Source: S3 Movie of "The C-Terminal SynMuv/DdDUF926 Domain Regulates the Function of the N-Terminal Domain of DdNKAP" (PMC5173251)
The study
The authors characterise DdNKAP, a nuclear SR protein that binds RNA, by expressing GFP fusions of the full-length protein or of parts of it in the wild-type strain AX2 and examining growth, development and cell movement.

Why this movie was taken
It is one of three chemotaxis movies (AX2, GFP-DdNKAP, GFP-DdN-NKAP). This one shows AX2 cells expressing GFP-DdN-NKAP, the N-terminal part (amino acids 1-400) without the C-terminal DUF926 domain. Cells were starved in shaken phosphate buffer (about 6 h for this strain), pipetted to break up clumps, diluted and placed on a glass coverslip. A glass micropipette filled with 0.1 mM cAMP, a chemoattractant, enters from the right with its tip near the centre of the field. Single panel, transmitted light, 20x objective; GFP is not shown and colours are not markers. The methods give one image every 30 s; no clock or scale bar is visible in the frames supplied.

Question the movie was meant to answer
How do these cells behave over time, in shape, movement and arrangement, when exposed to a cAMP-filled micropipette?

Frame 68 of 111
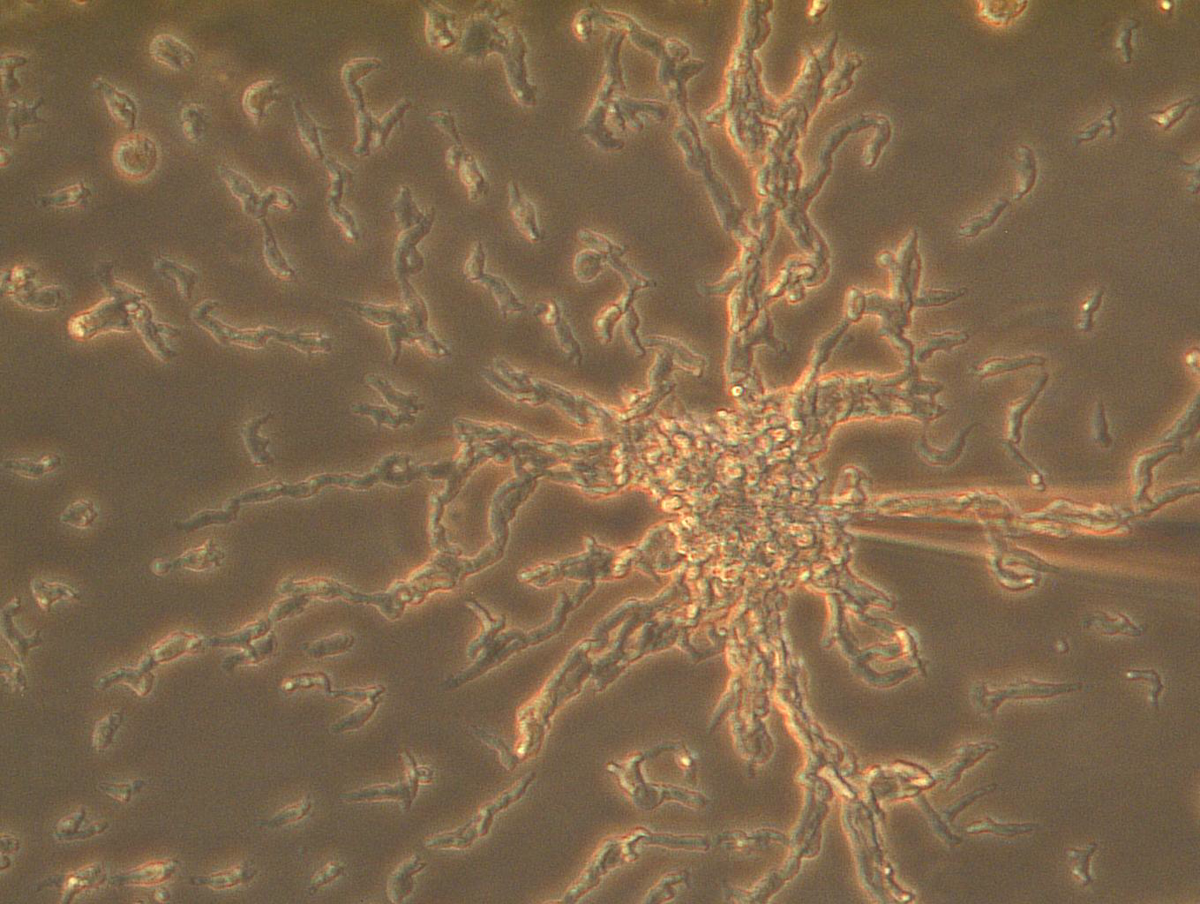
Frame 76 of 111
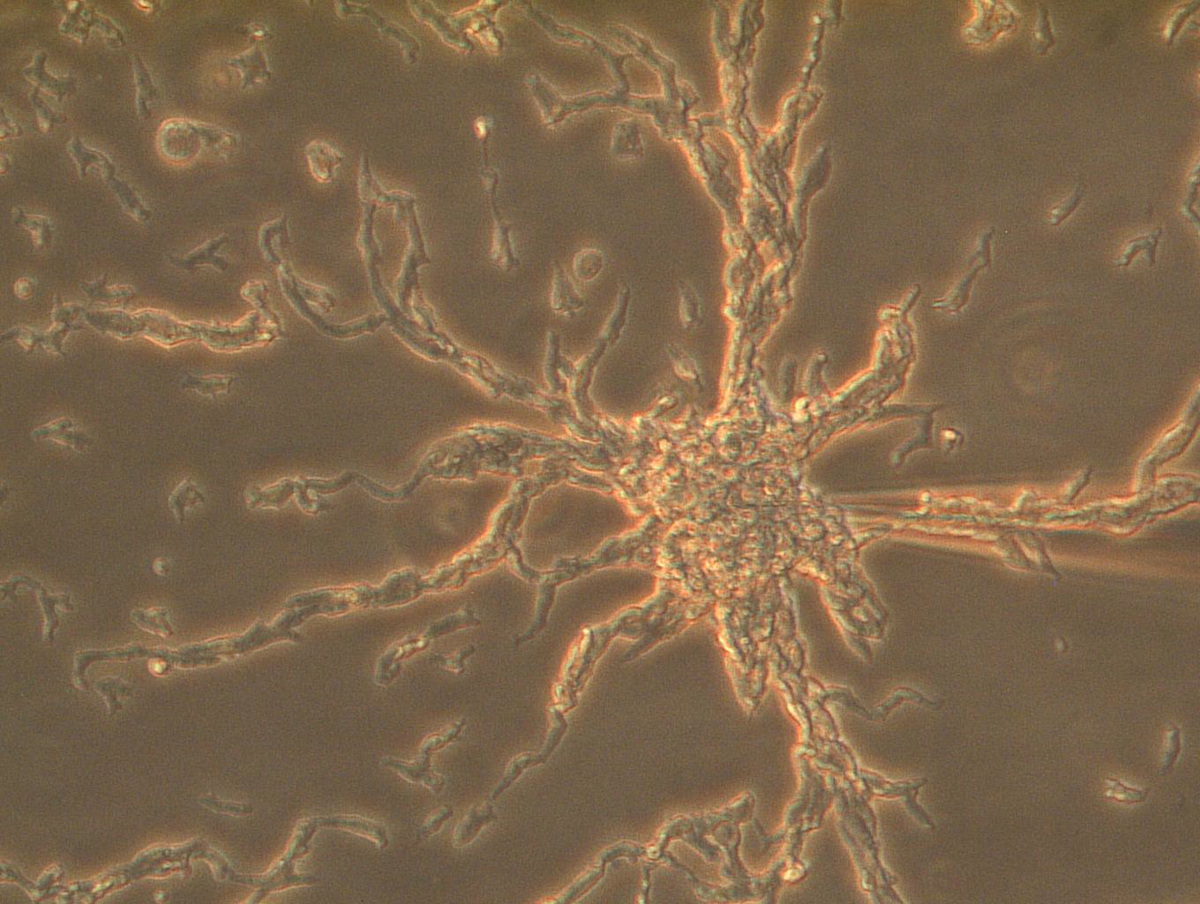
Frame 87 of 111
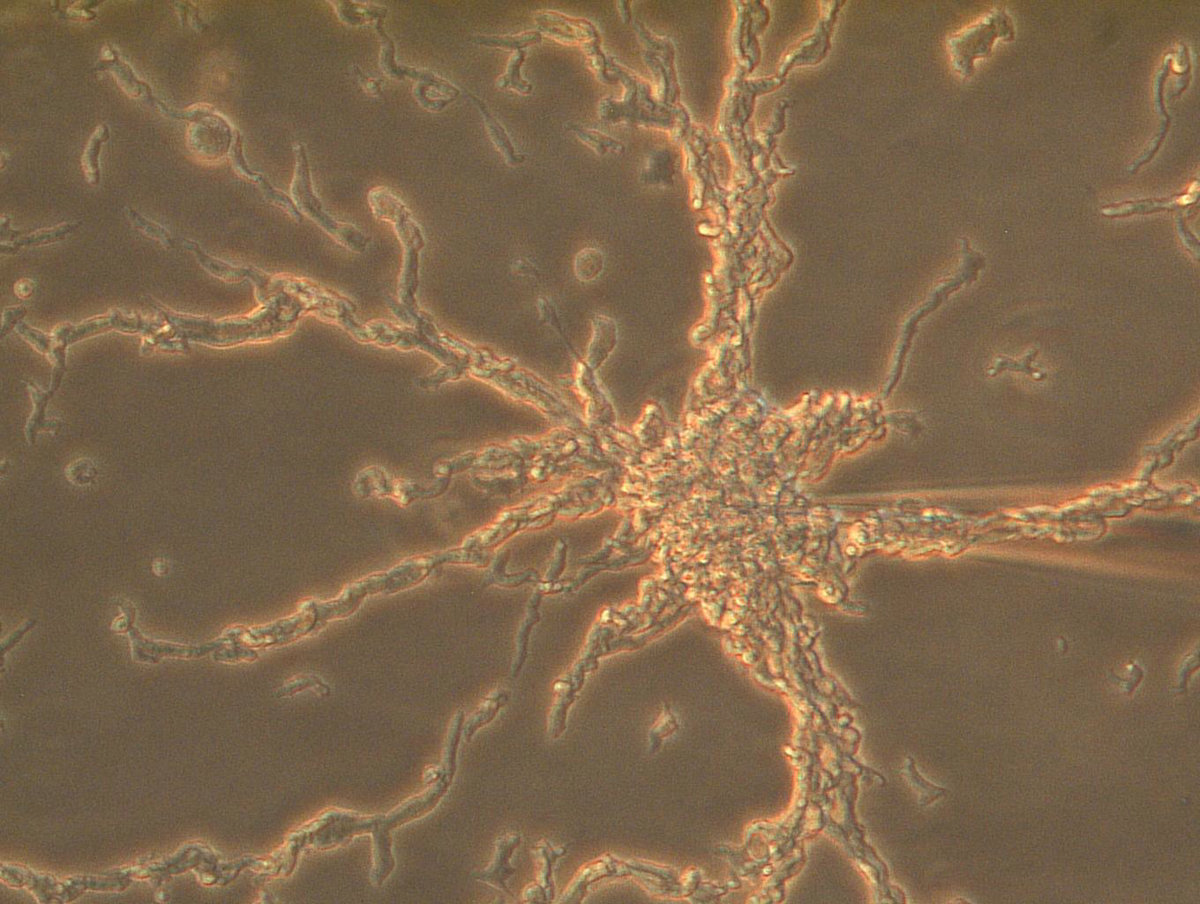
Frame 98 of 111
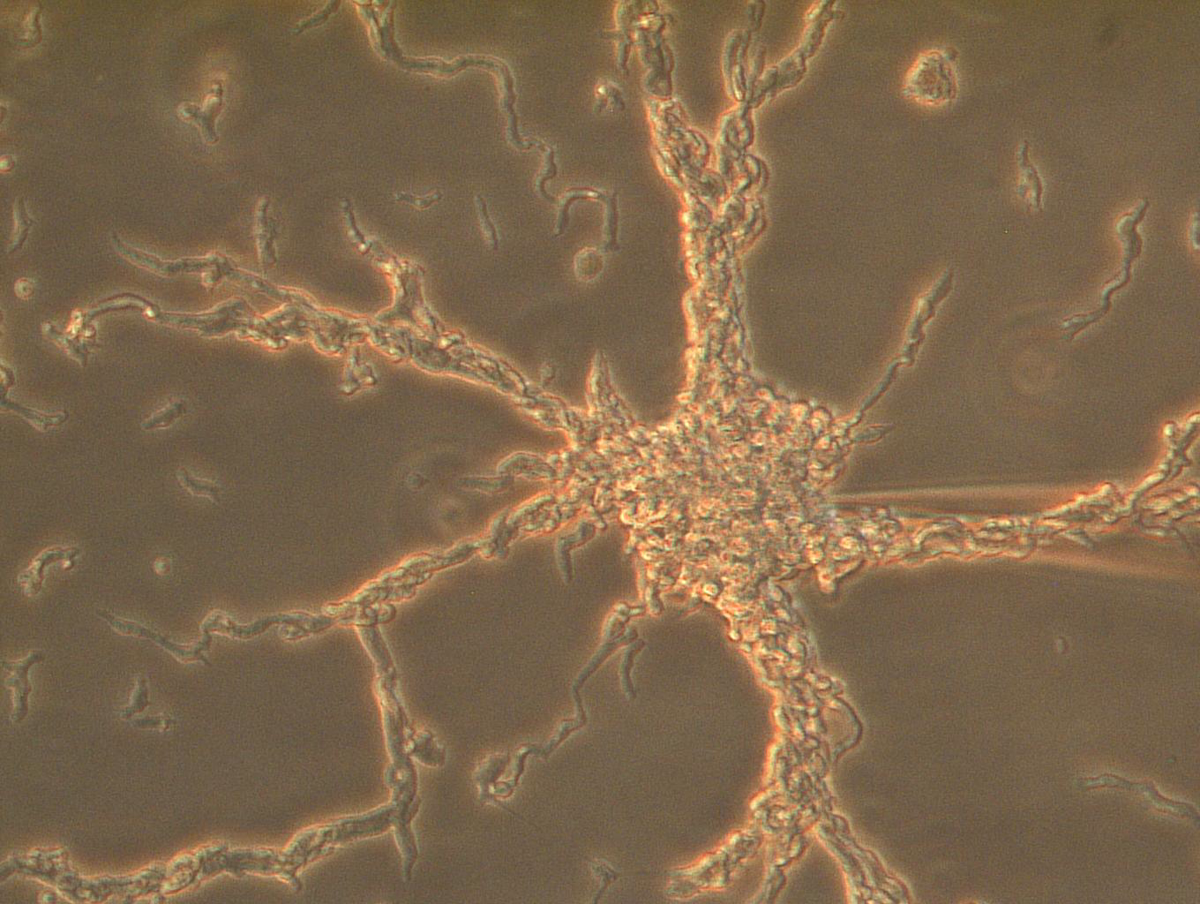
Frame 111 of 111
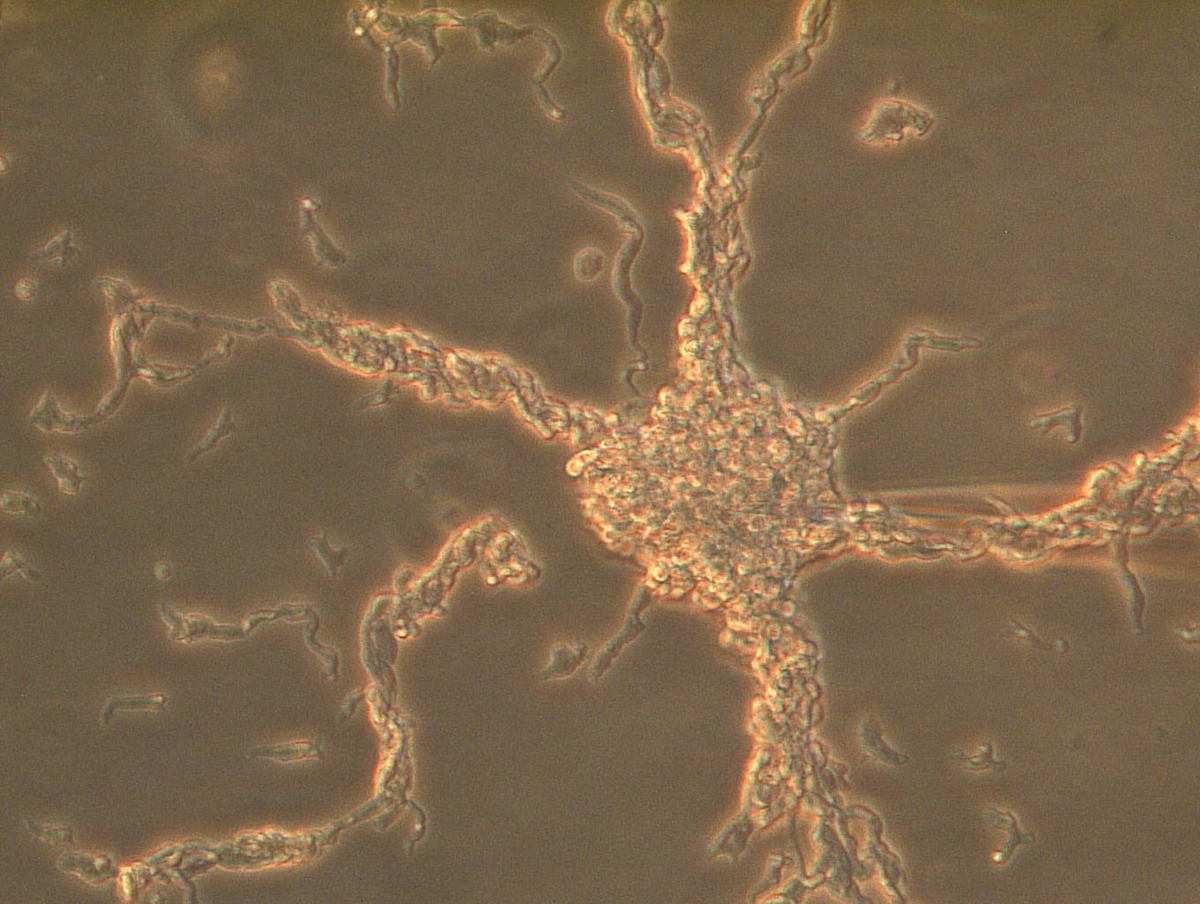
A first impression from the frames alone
A closed, ring-like cell or small cell group creeps inward for about 13 min without opening into a file. Seen: a bright-edged loop with a darker centre, larger than a typical single cell, appears in the nearly empty upper shaft-side area. It keeps a closed, roughly triangular outline from frame 85 to 111 and drifts steadily inward and downward by only a few cell lengths. Stream cells cover that distance much faster. The notes do not mention it. Inference: it could be a few cells following each other nose to tail in a circle, with most crawling spent on rotation, or one large flattened cell with a ruffled rim. Its slow but steady direction means it still senses the centre, unlike the stationary rounded cells.

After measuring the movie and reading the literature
One giant amoeba crawls slowly towards the centre
The slow isolated object is not a ring of circling cells: it looks like one oversized amoeba that keeps changing shape and crawls almost straight inward about three to four times more slowly than small cells nearby, and of four oversized objects followed it was the only one that moved inward.

In the nearly empty upper right of this movie, one large object creeps towards the centre while small elongated cells run past it. The first reader saw a closed ring, perhaps cells chasing each other in a circle, or one large flattened cell. Nothing is labelled, so the number of cells or nuclei inside cannot be tested here.

Enlarged five times, there is no ring. The object is filled with continuous granular texture and shows no internal cell borders. Nor does it keep one triangular outline: it enters elongated, retracts a trailing arm at frames 91-94, rounds up at 98-100 and becomes a fan or crescent by 108-111. It had been at the upper image border since about frame 60, with little visible advance until about frame 82.

The slow, directed movement is real for this one object. From frame 88 to 111 it advanced 4.96 px per frame, almost straight, 19 degrees from the line to the pipette tip, with field drift below 1 px. Six track segments of smaller objects in the same clearing advanced 13.5-22.9 px per frame, all faster, though they are not six independent cells. Its area is about three times the usual. Interior flow shows no turning (-0.9 +/- 1.8 degrees per frame) where an imposed 10-degree turn was recovered, so circling cells are not supported.

The best reading is one giant amoeba (about 75%); a tight clump with hidden borders remains possible (about 20%). Multinuclearity is inferred.

The other oversized objects count against a general rule. Three more were followed: one early in this movie, one in AX2 and one in the GFP-DdNKAP movie. None moved inward (approach -0.5, 0.0 and 0.0 px per frame). So one of four did. Oversized objects are not specific to the truncated protein, and the creep is a single case.

The paper does not discuss it. Fig 8A gives averages of ten cells per strain. Fig 2E shows a three-nucleus cell in the GFP-DdNKAP strain, and cells were grown in shaken medium. S1 Fig shows raised DGAP1 and cortexillin I in the full-length strain, without a link to cell size. The nearest published work shows that induced multinucleate giants still move towards cAMP (PMC12824319); what is left is that this one was slower than its neighbours.

Why it is slow, and whether it follows the pipette or the aggregate, is untested. This looks like an ordinary giant cell of a known kind.

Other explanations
1. Compact clump of about 3 cells, not circling: 20%. For: area; clumps do occur in this assay. Against: other clumps show refractile internal borders; one arm retracts into one body. Not excluded without a marker.
2. Cells circling nose to tail (reader's first idea): 2%. Against: no hole, no cell ends, no detected rotation.
3. Debris or passive drift: 1%. Against: active shape change, field drift below 1 px.
4. Normal-volume cell, only very flat (reader's second idea, taken literally): 2%. Against: 2197 px2 even when rounded at frame 100, over twice the normal median.
Cause of slowness: size, poor polarity, strong adhesion and weak response are all untested. Drag by the attached particle is not favoured: net speed was lower, not higher, before it was seen (3.2 against 5.7 px per frame) and about the same as it was left (4.7).

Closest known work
Nearest: PMC12824319 (opened). Giant multinucleate Dictyostelium made with blebbistatin plus shaking keep cAMP relay, polarity and movement towards cAMP, 'broadly similar' to controls; shaking alone gave more slightly larger wild-type cells. Same: oversized cells moving towards cAMP. Differs: induced and labelled, no slowing reported in the passages read.
PMC8727941 (opened): gmfA-null cells are multinucleate mainly in suspension, with broad fan-shaped pseudopods and chemotaxis comparable to wild type. Differs: mutant, no speed by size.
Found, not opened: PMC7349700, PMC11099102 (division of multinucleate cells); PMC5064014 (human NKAP and chromosome alignment, a lead only).
Left as new: only that one incidental, unlabelled oversized object was slower than its neighbours.

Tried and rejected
Two early segmentations fragmented the object and gave false step lengths; replaced by local masks checked by overlay. An earlier AX2 giant track (net 0.7) included masks merged with neighbours (up to about 4250 px2); replaced by a size-limited track (net 0.4). One script stopped on an error after three tracks, one of them only two points long and unused. No near-identical consecutive frames below the threshold used. Giant fraction per strain not counted, because neighbouring cells merge in the masks. No scale bar, so speeds stay in pixels. My first report gave 4-5 times slower from two cells and said movement was similar before frame 90; both are corrected here by a check.

